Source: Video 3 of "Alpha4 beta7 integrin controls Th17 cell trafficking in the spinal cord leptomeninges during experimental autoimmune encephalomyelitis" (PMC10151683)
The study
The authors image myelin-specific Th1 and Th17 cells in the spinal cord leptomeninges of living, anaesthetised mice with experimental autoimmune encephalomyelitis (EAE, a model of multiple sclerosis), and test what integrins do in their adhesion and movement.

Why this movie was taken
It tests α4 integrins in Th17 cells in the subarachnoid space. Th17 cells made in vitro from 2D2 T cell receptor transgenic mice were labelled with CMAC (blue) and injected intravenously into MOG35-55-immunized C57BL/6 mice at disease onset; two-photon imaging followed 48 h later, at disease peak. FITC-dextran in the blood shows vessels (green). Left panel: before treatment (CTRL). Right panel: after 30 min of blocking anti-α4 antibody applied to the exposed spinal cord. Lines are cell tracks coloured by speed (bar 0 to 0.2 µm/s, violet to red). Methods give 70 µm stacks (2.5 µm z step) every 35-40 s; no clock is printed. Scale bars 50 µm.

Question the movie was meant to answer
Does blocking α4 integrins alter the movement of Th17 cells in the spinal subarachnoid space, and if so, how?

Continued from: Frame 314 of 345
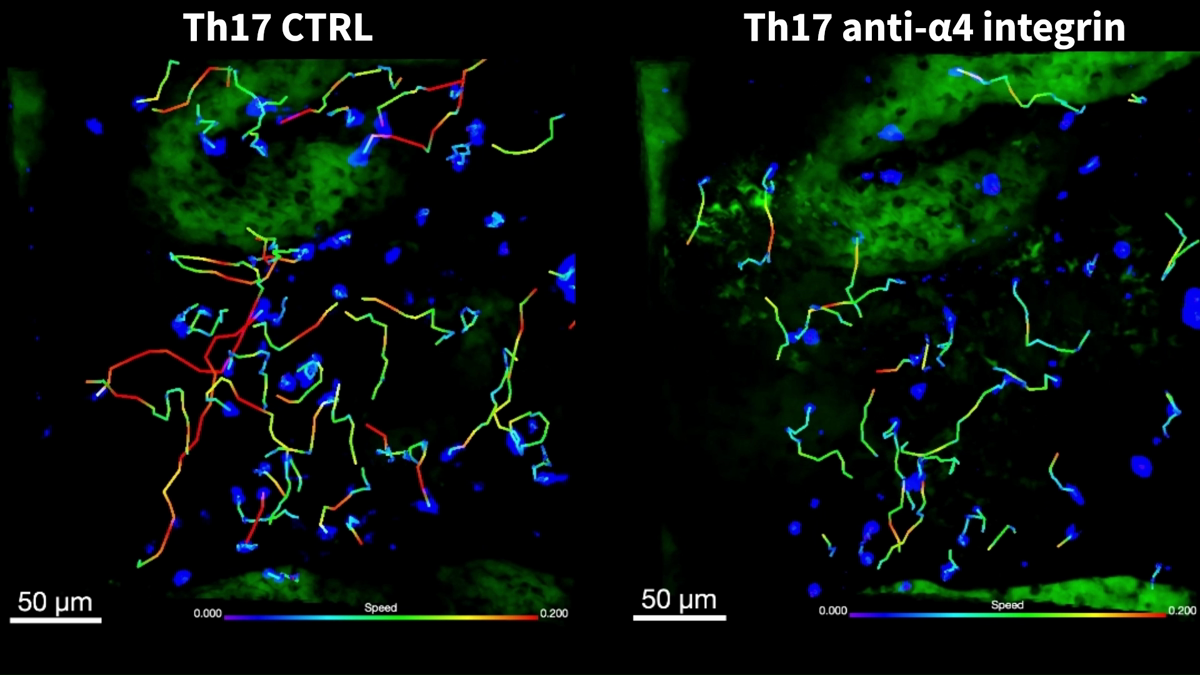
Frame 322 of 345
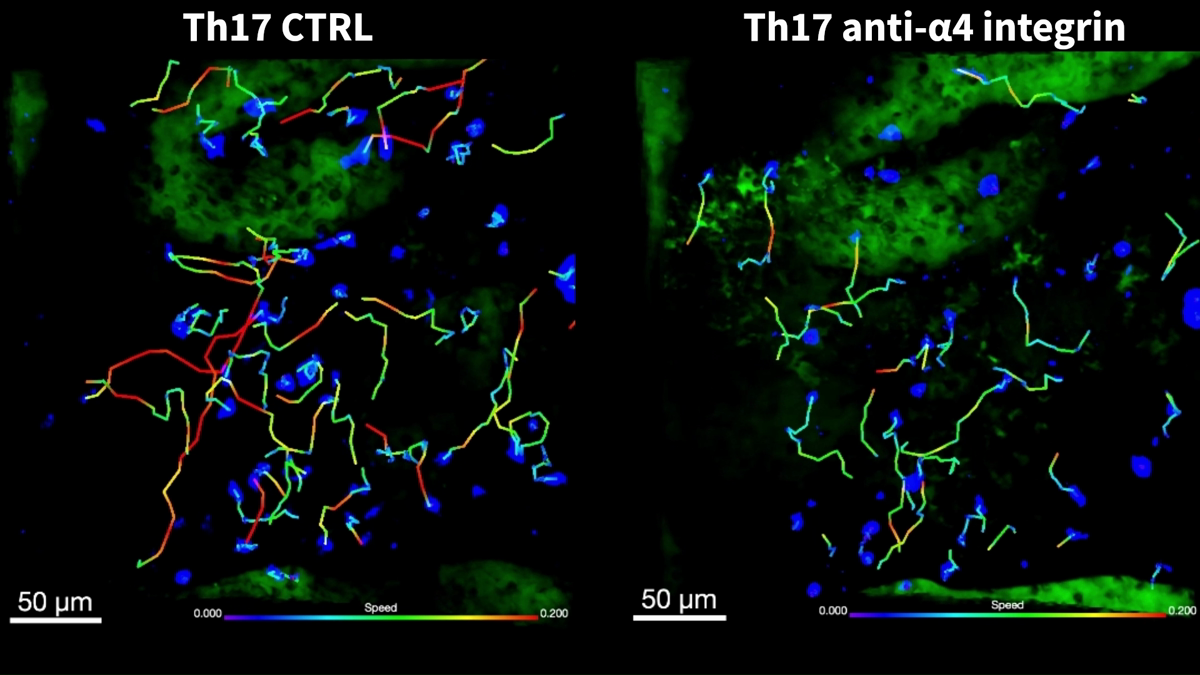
Most control Th17 cells make only short adjustments over about one imaging interval, but a few keep sprinting, so slowing is not shared by the whole population. The long runner adds roughly 7 µm with another slight bend. Beside the upper vessel, the long-tailed cell stays drawn out with little displacement, polarised but not advancing, while the cell that had touched it slides past by about 10 µm and becomes elongated, so that contact did not hold it. Low in the tissue, the recent runner continues near the top of the speed scale for about 8 µm. A body becomes clearer at an old track end just below the main vessel, probably as a cell re-enters the imaged depth.

With α4 blocked, one cell low in the tissue advances about 6 µm and the loop cells hold position. Of two touching cells below the vessel, only the rounded one remains clearly visible. Its partner could have crawled out of depth, but branched dextran-marked structures beside the vessel become clearer at the same time, suggesting a small tissue shift. This loss is therefore not evidence of detachment. Slow intervals in control also caution against judging α4's role from any single step.

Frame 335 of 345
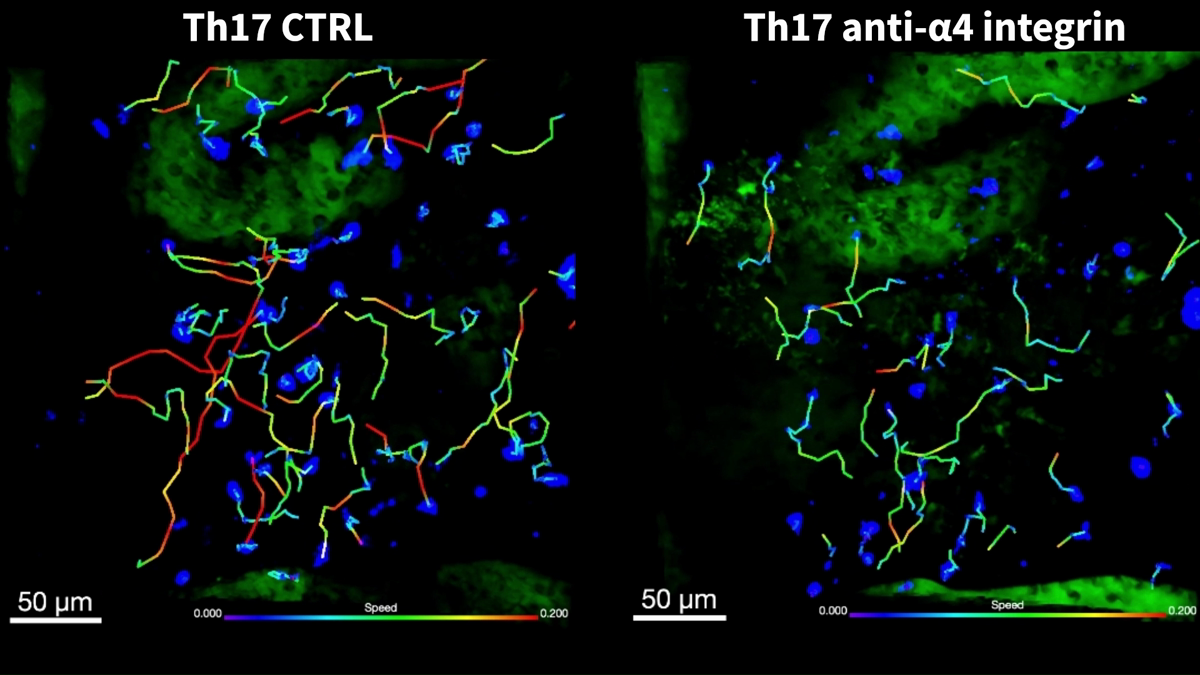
Most control Th17 cells again reposition and reshape over about one imaging interval, while one persistent runner continues. Low in the tissue, that cell advances about 10 µm more, completing over 40 µm of near-maximal crawling in five intervals. At the upper vessel, the cell that had slid past its neighbour goes from drawn out to compact after a short displacement, as expected when the rear releases and the body contracts. At the lower vessel margin, one cell shifts several micrometres away while a thin link to its neighbour remains, probably a lagging process. In the centre, a slow cell takes a short step and another fades where it had overlapped the runners' route; the long runner's own track no longer ends on a visible cell. A low cell extends its path by several micrometres.

With α4 blocked, most tracks scarcely lengthen and the loop cells hold position. One loop cell looks more irregular, and a low cell draws out and moves about 7 µm, so protrusion persists with little translocation elsewhere. Because the vessel texture also changes in both conditions, part of this reshaping and fading could be a small shift in imaged depth. Slow crawling is common to both populations here, but the only near-maximal run is in control.

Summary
In EAE leptomeninges, Th17 cells mostly outside the vessels crawl by repeated front extension and rear release, switching among runs, turns and local searching. No clock is printed; the file holds 23 time points, so at 35-40 s each it spans about 14 minutes. Within roughly 2 minutes (frame 46), some control cells ran while neighbours stayed put. By about 5 minutes (frame 126), runners had reversed and others had resumed after pausing. Around 7-9 minutes (frames 181-211), one control cell made a long, near-maximal run and then turned sharply without slowing. By about 11 minutes (frame 277), control paths combined sprints with tight loops. Around 13-14 minutes (frames 322-335) most control cells made short adjustments, but one still sprinted, covering over 40 µm in its last five intervals.

After α4 blockade, cells still crawled, occasionally fast, but mostly built shorter paths at intermediate speed, while three rounded vessel-loop cells held position throughout. α4 integrins probably help cells sustain traction. The antibody should block both α4β1 and α4β7, and this movie cannot separate them. LFA-1, integrin-independent crawling or residual α4 could support the remaining movement; in other work LFA-1 blockade also slowed Th17 cells in this space [PMC6813462].

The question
The movie answers largely yes for this site: blocking α4 integrins reduces Th17 crawling without stopping it. Linking cell bodies between time points, independently of the drawn tracks, about 23% of control displacements exceed 5 µm per interval against 11% after blockade, and mean speed falls from roughly 5 to 3 µm/min. The gap is widest late, about 19% against 6% over the last eight intervals. The same measure applied to the companion Th1 movie barely changes (11% against 10%), which argues against a general effect of exposure or time. Frames 211, 277 and 335 show the contrast best. Frame 126 shows that fast steps survive blockade, and frame 211 that treated cells can link several steps.

The size of the effect across animals and its mechanism remain open. The movie shows one site, apparently the same before and after, without isotype antibody, so time, light exposure or tissue change could contribute. Tracking criteria are unknown, fewer cells are visible after treatment even at frame 1, and cells leave the imaged depth. Detachment is not demonstrated. The companion α4β7 movie shows a crowded field in which the same measure falls only slightly (15% to 13%), so it does not settle which α4 pair matters.

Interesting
First, three rounded cells at the vessel loop stay put under α4 blockade, though one repeatedly stretches and rounds up. They may be held by LFA-1 or antigen contact, or be trapped, dying or engulfed. Their immobility is clear; the cause is not. Adding LFA-1 or MHC class II blockade, with viability and macrophage labels, would separate these.

Second, control cells travel in opposite directions along nearly the same route (frames 277-290), and two paths beside the lower vessel margin run almost parallel in opposite directions, while other cells loop locally. Shared fibres could guide paths without setting direction, and antigen-presenting cells could hold the loopers. Confidence is low to moderate, since few cells show this. Second-harmonic imaging of collagen with labelled antigen-presenting cells would test it.

Third, extravascular dextran is more evident after treatment from frame 1, and from about frame 150 branched structures brighten several-fold beside the loop's outer edge while the vessel lumen dims. Two Th17 cells crawl into that patch and slow there. In other work dextran-laden perivascular phagocytes are MHC class II-positive and contact T cells [PMC5116921], so these could be antigen-presenting cells, but a slow change in imaged depth could produce the same pattern. Time-matched isotype controls, fresh dextran and a macrophage reporter would test whether α4 blockade contributes.

